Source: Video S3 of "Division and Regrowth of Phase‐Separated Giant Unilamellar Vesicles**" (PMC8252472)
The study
The authors work with giant unilamellar vesicles (GUVs), synthetic lipid compartments with no cells involved. The membrane separates into a liquid-disordered (ld) and a liquid-ordered (lo) phase. They change the osmolarity outside the vesicles by several means and compare vesicle shape with a geometrical model.

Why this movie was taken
It tests a local, light-controlled osmolarity change. The GUV (Lipid Mix 1) sits in a solution of CMNB-caged fluorescein, which 405 nm light splits into three components, including fluorescent fluorescein. The vesicle is filmed by confocal microscopy before and then during 405 nm illumination. Orange is LissRhod PE, marking the ld phase (561 nm excitation); the lo phase carries no stated dye. Grey is brightfield, stated for the part before illumination. Only one fluorescence track was recorded; 405 nm excitation and released fluorescein can bleed into the background. The first part covers about two minutes, at a reduced frame rate to limit bleaching; the second is on a scale of seconds. Exact frame intervals are not given. Scale bar 10 µm.

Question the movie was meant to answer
Does the vesicle's shape change before or during 405 nm illumination, and if so, where and how fast?

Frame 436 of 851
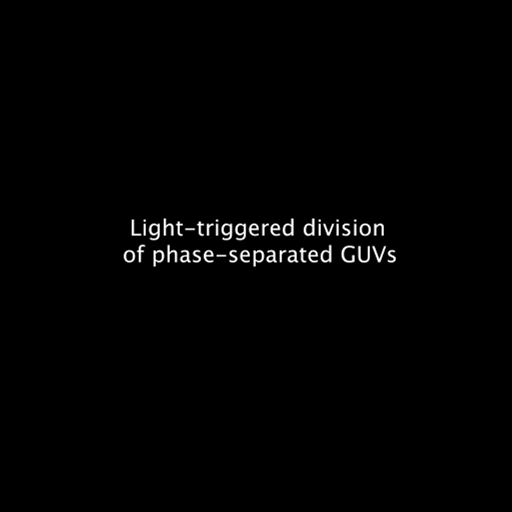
The system is a cell-free compartment: a giant vesicle whose single lipid bilayer has sorted itself into a liquid-disordered (ld) domain, which takes up LissRhod PE, and a liquid-ordered (lo) domain with no stated dye. No cytoskeleton or division protein is present, so any shape change has to come from membrane mechanics and water flow. Where the phases meet, lipid mismatch costs energy, and this line tension pulls the boundary toward a shorter ring. In a taut vesicle the enclosed water resists that pull, because narrowing the boundary at fixed membrane area requires a smaller volume. In other phase-separated vesicles, raising the outside osmolarity draws water out through the bilayer, leaving excess area that lets the boundary constrict into a neck.

Here the trigger is 405 nm light: each caged fluorescein splits into three components, so solute should rise locally outside the vesicle. The period before illumination tests whether the shape is stable without uncaging.

The vesicle's present state is unknown, because this frame is only a title card. Its wording, "Light-triggered division", is the authors' claim; the coming frames must show whether the boundary narrows, whether this begins with illumination, and whether the two domains actually separate.

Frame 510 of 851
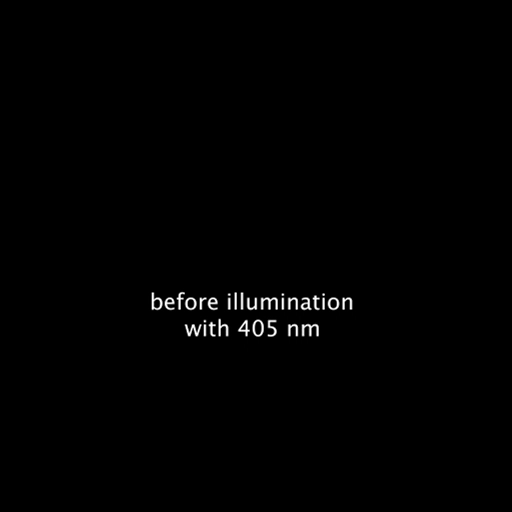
The vesicle is still unseen, so nothing about its shape or phase boundary can be read yet; the label only says that the coming sequence is the baseline, before 405 nm light. In that period the caged fluorescein should stay largely intact, because the 561 nm light that excites LissRhod PE is probably too low in energy to cleave the cage. With little new solute outside, the vesicle should have no added osmotic reason to lose water, and its volume and boundary ring should hold steady.

That makes the baseline a test of the alternatives: a boundary that narrows here would point to evaporation, an osmotic mismatch left from preparation, or effects of imaging light on the lipids, rather than uncaging. A steady boundary over about two minutes would make a later, seconds-scale change easier to attribute to the 405 nm light, though not by itself to osmolarity.

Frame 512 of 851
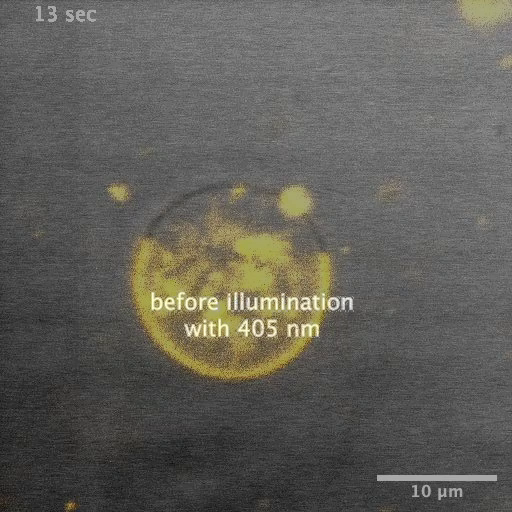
The vesicle sits before 405 nm exposure as one nearly spherical compartment about 16-17 µm across, with its two phases fully sorted: LissRhod PE lines the larger ld cap, and the smaller lo cap shows only as a thin brightfield outline. The two caps join in a smooth contour without a neck, and the boundary ring, about 15 µm wide, is nearly as wide as the vesicle. Line tension is probably pulling on that ring, but a nearly full vesicle has little spare membrane area to let it narrow.

From 11 to 13 s the outline and boundary hold steady, too short a time to establish stability; the overall brightening is a video fade-in. Patches of LissRhod PE within the outline rearrange, so they are mobile, probably enclosed small vesicles or lipid clumps drifting in fluid. My earlier "single bilayer" was therefore too simple: it can describe only the outer membrane, whose layer number is not resolved here.

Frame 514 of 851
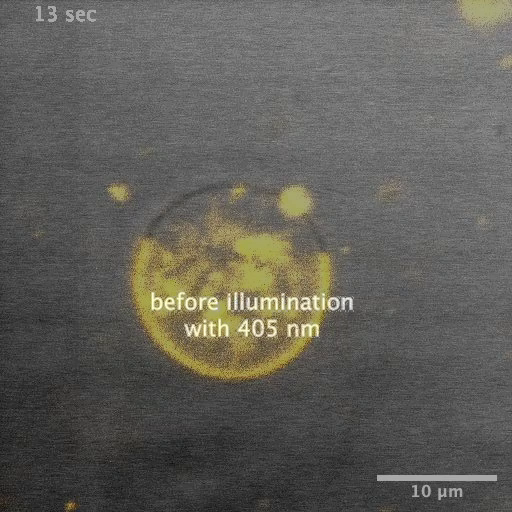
The vesicle shows no new behaviour here: the clock still reads 13 s, and even the mobile LissRhod PE patches inside it keep exactly the same arrangement. Since those patches rearranged between 11 and 13 s, this is almost certainly the same recorded moment shown twice. The unchanged ld and lo caps and the wide boundary ring therefore add no evidence that the vesicle is osmotically stable. That test still depends on later clock times in the two-minute baseline.

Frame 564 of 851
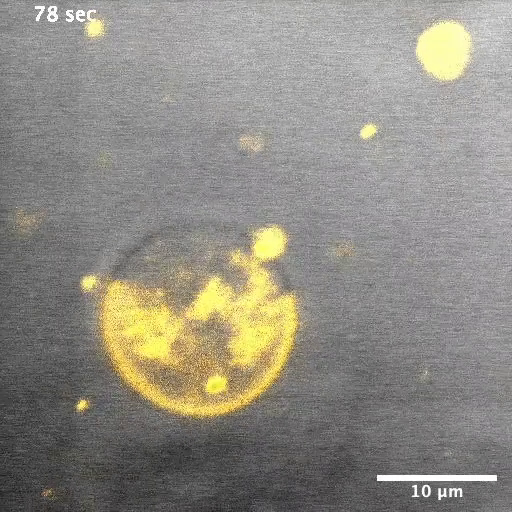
The vesicle holds its volume and shape through the first 78 s without 405 nm light, as expected if water is near osmotic balance across its membrane. It stays about 16-17 µm across, and its phase boundary remains about 15 µm wide with no neck, so line tension alone is not closing the ring. This weakens evaporation or 561 nm imaging as a cause of any later narrowing, although small volume losses would escape detection.

The whole vesicle moves about 4 µm, and a large LissRhod PE-rich body nearby shifts in much the same direction, so flow or stage drift is likelier than self-propulsion. Inside, the LissRhod PE-rich material keeps regrouping into clumps and gaps, consistent with loose membranes in a fluid lumen. One round LissRhod PE-rich body travels with the lo cap's edge throughout, so it is probably attached, perhaps an adhering vesicle; it is not a new bud, because it was already there at 13 s.

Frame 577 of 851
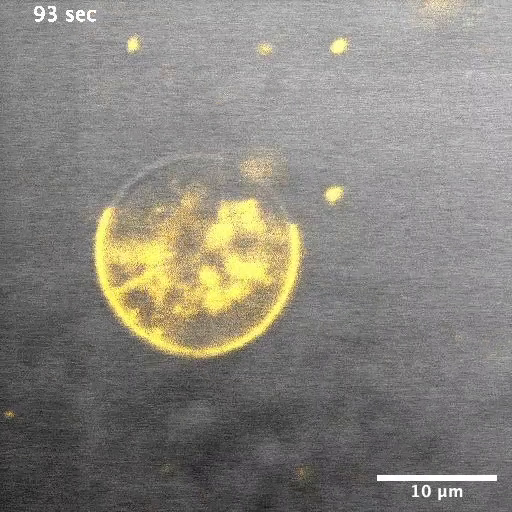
The vesicle still shows no osmotic or line-tension response without 405 nm light. From 83 to 93 s it stays about 17 µm across, and its ld-lo boundary remains about 15 µm wide with no neck. Its slightly larger diameter than at 78 s is not swelling: a focus change between 78 and 83 s brought the section closer to the equator, so LissRhod PE now traces a thin, sharp ld wall while neighbouring bodies blur.

Inside, LissRhod PE-rich membranes continue to regroup within seconds while the outer wall stays smooth, so the lumen is fluid and its contents are not visibly deforming the boundary.

Between 88 and 93 s the vesicle and its surroundings move together by roughly 6 µm, from flow or a stage shift. An apparently separate neighbour also keeps its spacing, so travelling with the lo cap is weaker evidence of attachment for the round body there than I suggested; that body has probably gone out of focus, not detached.

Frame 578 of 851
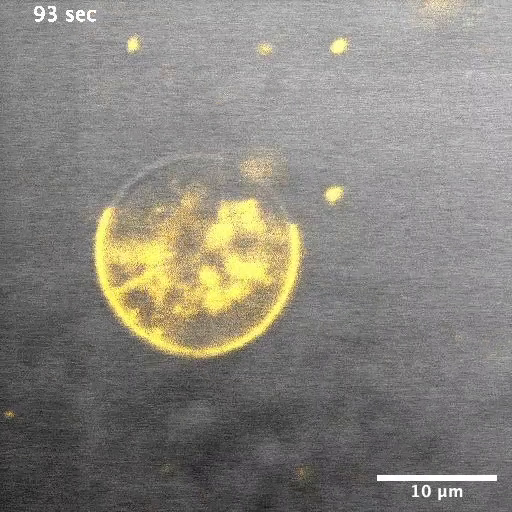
The vesicle shows no new behaviour here: the clock still reads 93 s, and the LissRhod PE-rich membranes inside, which had been regrouping within seconds, keep exactly the same arrangement. This is almost certainly the same recorded moment shown again, so the steady ld and lo caps, the phase boundary about 15 µm wide and the absence of a neck add no further evidence of osmotic stability. The baseline without 405 nm light is still supported only up to 93 s, and the remaining part of the roughly two minutes has yet to be seen.

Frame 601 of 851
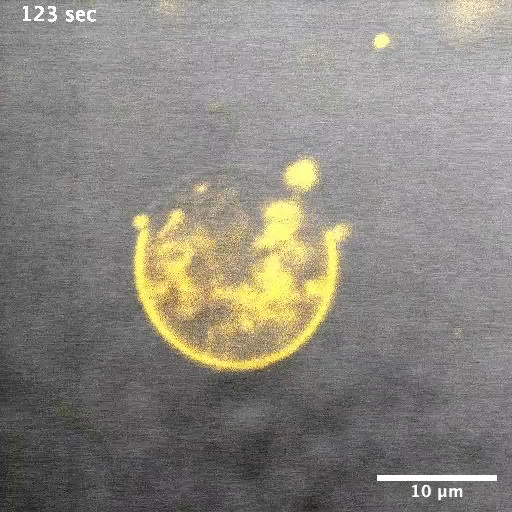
Without 405 nm light, the vesicle keeps its water and its shape almost to the end of the roughly two-minute baseline. From 93 to 123 s it stays about 17 µm across, with a phase boundary near 15-16 µm and no neck, so neither slow evaporation nor 561 nm exposure has freed enough membrane area for line tension to visibly close the ring.

What changes is its outer surroundings. A small LissRhod PE-rich body appears at one side of the ld-lo boundary by 103 s and stays there; it may have docked or come into focus, though a small bud is not excluded. On the other side, a separate neighbour drifts in until it appears to touch the ld rim at 123 s, which does not show fusion.

The round body at the lo cap sharpens again by 108 s, confirming that it had only lost focus. It holds its place while that neighbour's spacing changes, so attachment now looks likelier than I last suggested.

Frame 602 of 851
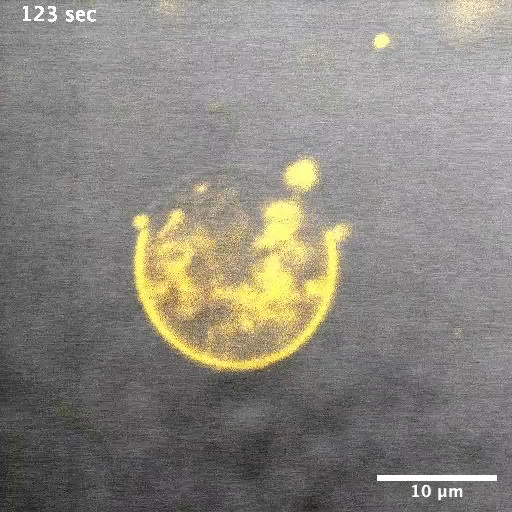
The vesicle shows no new behaviour here: the clock still reads 123 s, and the LissRhod PE-rich membranes in its lumen, which otherwise regroup within seconds, keep exactly the same arrangement. This is almost certainly the same recorded moment shown again, so the wide, neck-free ld-lo boundary adds no further evidence of osmotic balance. Nor can the unchanged contacts, with the small body on one side of the boundary and the neighbour at the ld rim on the other, tell docking from mere overlap or from a small bud.

The baseline without 405 nm light therefore stands as supported up to 123 s, about the two minutes planned.

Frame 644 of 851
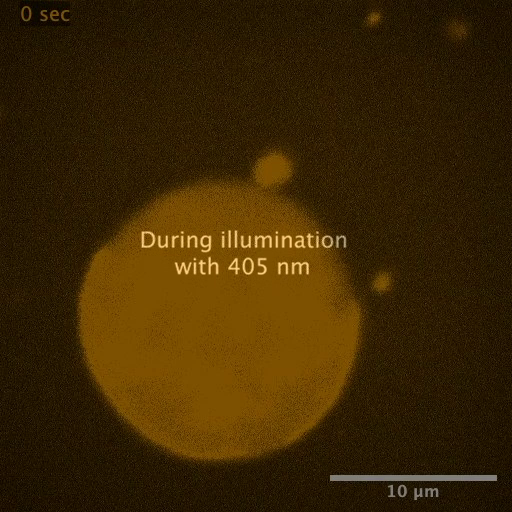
At the start of the 405 nm recording, the vesicle still has no neck. Allowing for the new magnification, it remains about 17 µm across with a phase boundary near 16 µm, so its volume and ring are close to their baseline values. Shallow corners at the ld-lo junction may be slight kinks from line tension, or may only mark where the labelled ld rim ends. The clock has restarted at 0 s, after an unstated gap.

The lumen now looks almost filled, probably by its LissRhod PE-rich membranes shown near saturation, perhaps with some 405 nm bleed-through; uncaging cannot be read from it, especially during the fade-in.

If these are the same bodies, the neighbour at the ld rim now sits clear of it, so that contact was not fusion, and the small body opposite is no longer visible. The round body still borders the lo cap but has shifted relative to the phase boundary, so any attachment must be mobile.

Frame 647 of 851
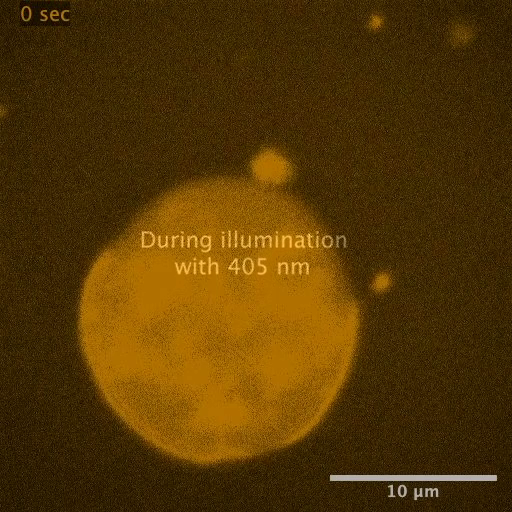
The ld membrane is probably losing tension: within the clock's first second, its smooth arc becomes uneven, flattening and dipping slightly along one flank beside a more pointed pole. A taut, full vesicle resists such bending, so this suggests that some spare membrane area is now available. Water loss to a saltier outside could supply it, since a very small volume change is enough for a shallow undulation; light-induced change in lipid area or a passing flow could also do so. One frame cannot tell a lasting deformation from a fluctuation.

The vesicle stays near 17 µm across, lengthens slightly if at all, and its ld-lo boundary remains about 15.5-16 µm wide, so line tension has not measurably closed the ring. LissRhod PE-rich membranes in the lumen now show clear gaps, so it is less completely filled than I suggested. The background also brightens, but the fade-in continues, so this does not report fluorescein release.

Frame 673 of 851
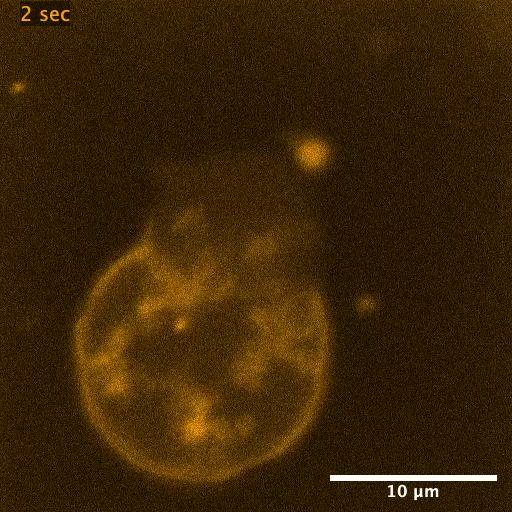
The vesicle is now dividing its volume into two bulges: line tension is constricting the ld-lo boundary, which the baseline never showed over 123 s. In about two seconds the ring narrows from roughly 15.5 to 10.5 µm, mostly within the first second and then more slowly. The vesicle lengthens from about 17 to 19-20 µm, and kinks at the junctions set the faint lo cap off from the ld cap. A focus shift could shrink the profile, but would not lengthen it.

The ld flank first flattens and buckles, then rounds up, as if slack membrane is being redistributed while the ring closes. This makes a passing fluctuation unlikely and fits water loss after uncaging, though direct light effects on the lipids remain possible. Volume loss itself is not measured.

LissRhod PE dims, probably by bleaching, exposing lumenal membranes, some reaching the boundary. The background dims too, so released fluorescein is not visible here. The two caps remain broadly joined.

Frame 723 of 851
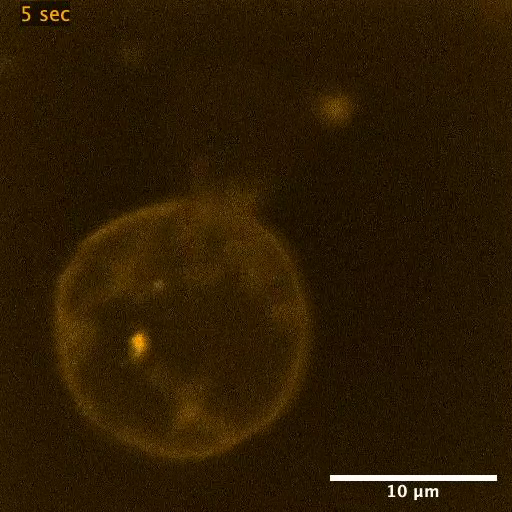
Line tension is now drawing the ring into a true neck. The ld-lo opening eases from about 10 µm at 2 s to 9 µm at 3 s and 7 µm at 4 s, then closes faster, to roughly 4 µm by 5 s, while the ld domain becomes an almost complete sphere. Geometry alone predicts this course: if volume falls steadily relative to membrane area, the ring of a nearly full vesicle first narrows quickly, then slows, and speeds up again once it is small.

The ld sphere nevertheless stays about 15.5 µm wide, so volume loss is not demonstrated, and light-induced extra area remains possible. LissRhod PE flares outward beside the neck at 4-5 s, either as ld membrane at the boundary or as inner membranes caught in the opening.

The lo side is still joined beyond the neck. A faint, even glow, of unclear origin because the lo phase has no stated dye, marks a lobe that bulges from about 6 to 7 µm long as the ring closes and is about 8 µm wide at 5 s. The round body stays at this lobe's edge and so moves farther from the ld sphere. Separation is not shown. The compact bright body in the lumen may simply have come into focus.

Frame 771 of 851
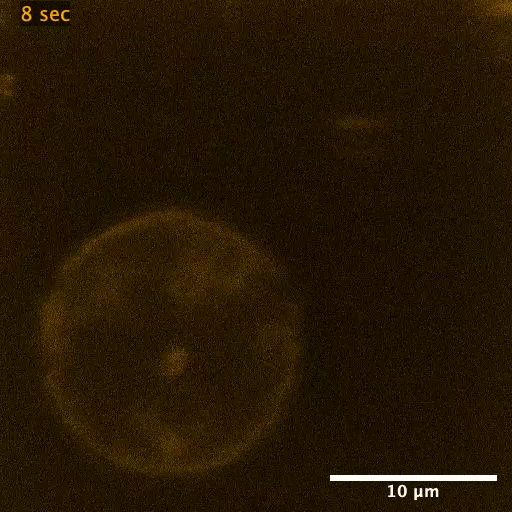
The ld domain finishes closing into its own sphere, the end state line tension favours once enough slack is available. The last LissRhod PE flare at the neck shrinks and is gone by about 6 s; from then to 8 s the ld wall stays round, so the shape change is fast and then stops. The lo lobe is still present as the neck closes: its faint glow, about 8 µm wide, lies against the ld sphere at 6 s and fades below detection by about 7 s. The vesicle has therefore become two lobes, but whether the membrane has split is unresolved, because a closed outline would also fit a neck below resolution or outside the focal plane.

The ld sphere remains about 15.5 µm wide, whereas simply closing the original ld cap at fixed area would give roughly 14 µm. Within rough measurement limits, this hints at hidden or light-induced extra area besides any water loss.

The compact lumenal body tumbles freely, so it is not anchored. The round body moves slightly farther from the ld sphere, then fades and smears, probably leaving focus; this cannot prove that the lo compartment separated. LissRhod PE keeps dimming, probably through bleaching.

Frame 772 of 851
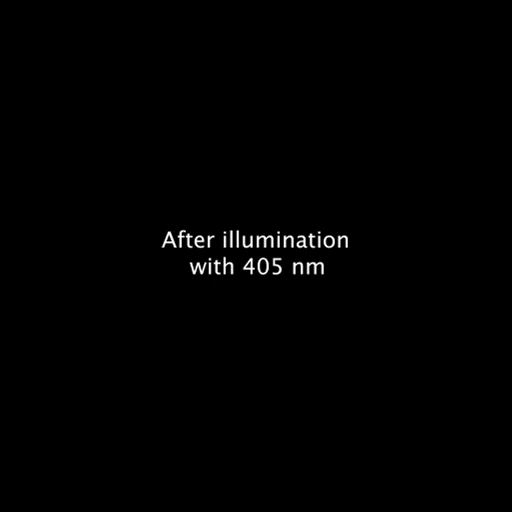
The vesicle is out of view, so the ld sphere's closed outline at 8 s remains its last known state, and whether the lo domain has split off is still open. The label says only that the next sequence comes after the 405 nm exposure, with no interval given.

That period tests reversibility. Small solutes such as fluorescein diffuse across tens of micrometres within seconds, so once uncaging stops, a local rise in osmolarity should fade and some water could flow back in. If a fine neck still joins the domains, re-swelling could widen it again, although line tension would oppose this. If the membrane has split, two separate spheres should persist and could drift apart.

A closed shape that persists would not by itself prove fission, since a narrow neck can also be stable. Seeing the lo compartment, especially moving independently of the ld sphere, would be stronger evidence.

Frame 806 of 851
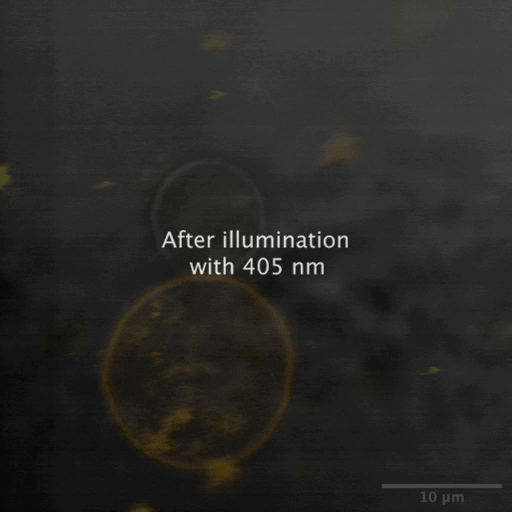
The vesicle's membrane appears as two closed-looking compartments after 405 nm exposure, not re-opened into one. Brightfield now outlines the lobe that showed only as a faint glow during illumination: a nearly round, unlabelled compartment about 9 µm across abuts the LissRhod PE-lined ld sphere, about 16 µm across. It is almost certainly the lo domain. Fission remains open, because the caption hides the contact, and their closeness fits a fine neck, adhesion or simply little time to drift.

Closing the original lo cap at fixed area would give a sphere of about 9 µm, close to what is seen, whereas the ld sphere exceeds its predicted 14 µm. The extra area therefore seems confined to the ld phase, perhaps from hidden folds or inner membranes, or from light acting on its lipids. Together the spheres would hold nearly the original volume, so any water loss was probably small, within rough measurement error; at fixed area, full closure would have needed a loss of about a quarter.

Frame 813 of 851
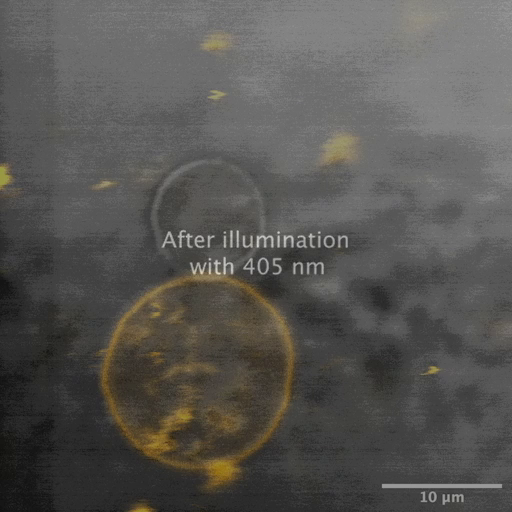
The two compartments show no new behaviour here. The LissRhod PE-rich membranes in the lumen, which earlier regrouped within seconds, keep exactly the same arrangement while the picture brightens in a video fade-in, so this is almost certainly one recorded moment. The closed shape is therefore seen at a single time after 405 nm exposure, at an unstated delay, and re-swelling has not been tested over time.

The clearer view does show how completely the phases and contents have sorted. LissRhod PE runs around the ld sphere without a visible break, even on the side facing its partner, while the roughly 9 µm lo compartment has no labelled rim. The labelled lumenal membranes lie in the ld sphere and none is evident in the lo compartment, so the contents were probably shared unequally. Any remaining opening must be small or outside this plane, but the caption still covers the contact, leaving fission unresolved.

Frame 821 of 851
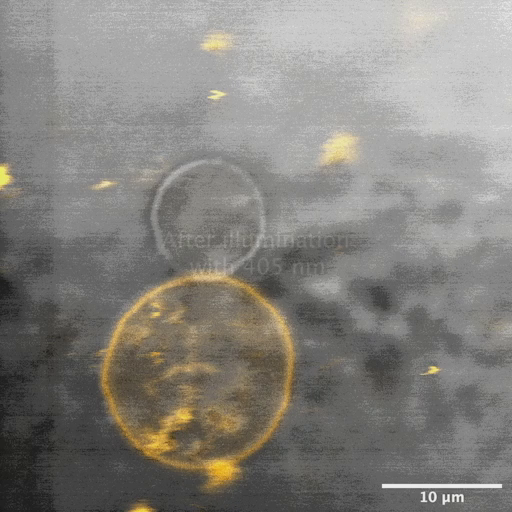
The two compartments show no new behaviour here: even the loose LissRhod PE-rich membranes in the ld lumen keep exactly the same arrangement, so this is still the same recorded moment after 405 nm exposure. It adds no test of re-swelling or drifting apart.

The fading caption does expose much of the contact, the place where line tension had been closing the ring. The lo compartment, about 9-10 µm across, narrows toward the ld sphere and meets it along one flank, while the other flank is not yet clear; LissRhod PE runs along the ld rim right across the junction. A micrometre-wide opening in this plane should have interrupted that rim, so the roughly 4 µm opening seen at 5 s has evidently closed to near or below resolution.

This is close to the limiting shape of two spheres meeting at a point. It fits a very fine neck, or complete fission with the daughters still touching or adhering; a still image cannot separate these.

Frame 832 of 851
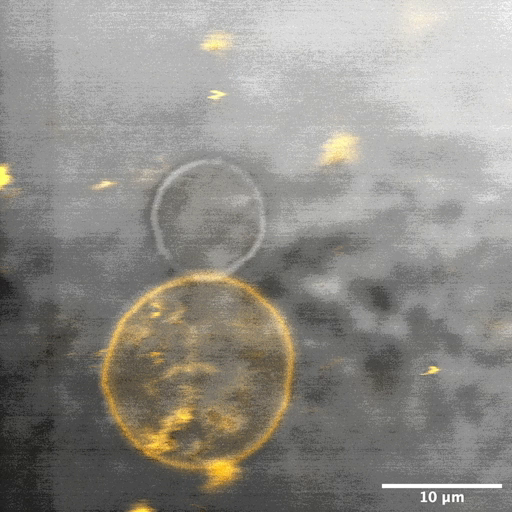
The two compartments show no new behaviour here. Even the loose LissRhod PE-rich membranes in the ld lumen stay fixed, so this is still one recorded moment after 405 nm exposure and cannot test re-swelling or drifting apart.

With the caption gone, the junction where line tension had been closing the ring is fully exposed. One flank of the lo compartment runs to the ld rim, but the other fades a couple of micrometres short. That flank probably lost contrast as it curved out of focus, since an actual hole in the membrane would be expected to reseal or spread. LissRhod PE still crosses the junction unbroken, paler where the brightfield signal of the lo wall probably overlaps it, which argues against a wide opening in this plane. The ld rim looks slightly flattened there, perhaps from adhesion or a residual fine neck. Near-complete closure is therefore supported, while fission is not shown.

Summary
The vesicle is a cell-free, phase-separated membrane: line tension at the ld-lo boundary pulls its ring shut, while the enclosed water resists until spare membrane area is available. Before 405 nm light, from 11 to 123 s, it stayed about 16-17 µm across with a ring near 15-16 µm and no neck, while LissRhod PE-rich membranes regrouped inside.

Under 405 nm light, on a restarted clock, the ld flank buckled within 1 s. The ring narrowed from about 15.5 to 12 µm by 1 s, 10 µm by 2 s, 9 µm by 3 s, 7 µm by 4 s and 4 µm by 5 s, while the lo side bulged as a faintly glowing lobe. By 6 s the ld domain looked closed, with the lo lobe still against it; the lobe's glow then faded, and the ld sphere stayed round to 8 s.

A single recorded moment after illumination shows an ld sphere about 16 µm across touching an unlabelled compartment of about 9 µm, almost certainly the lo domain. Water loss after uncaging is the expected cause, but neither osmolarity nor fluorescein release could be read here.

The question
Yes: the vesicle held its shape before illumination and changed during it, at the ld-lo boundary, going from a wide ring to apparent closure in about 6 s. The movie answers where and how fast clearly, for one vesicle within one optical plane. Frames 512-602 show the stable baseline, 644-771 the constriction, and 806-832 the two-lobed outcome.

It answers the cause only partly. The gap between recordings is unstated, and no vesicle without caged fluorescein is shown under 405 nm light, so direct light effects remain possible. In other, already deflated vesicles, at least a minute of 405 nm light without a photosensitizer left buds that did not split (PMC8323123), but that does not replace a control with these lipids and dye. Complete division is not shown either: a fine neck or adhering daughters would look alike.

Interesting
1. The final spheres hold roughly the original volume but need about 15-25% more area, apparently in the ld phase. Isolated lipid bilayers rupture at 2-4% stretch (PMC8564416), so lumenal membranes or hidden folds may have supplied lipid, perhaps with photo-oxidation adding some. Moderately sure, since diameters come from single sections. Test with z-stacks, vesicles with empty lumens, and 405 nm light without the caged compound.

2. Constriction was fast, slower, then fast again, yet no change in the driving rate is needed. For two spherical caps of fixed area losing volume steadily and closing at 6 s, geometry gives rings of about 12, 10.5, 9, 7 and 5 µm at 1 to 5 s, close to those seen. This fits a steady fall in volume relative to area, from water loss, area gain or both. The fixed-area version needs about a quarter of the volume to leave, which the final diameters do not show. Moderately sure. Test with fast volumetric imaging of volume and area at several light doses.

3. Labelled lumenal membranes lie in the ld daughter, with none evident in the lo one. Links to the ld wall or size exclusion at the neck could sort contents. Low confidence, as unlabelled membranes would be missed. Test with an encapsulated tracer and a second membrane dye; bleaching the tracer in one daughter would also show whether the lumens remain connected.

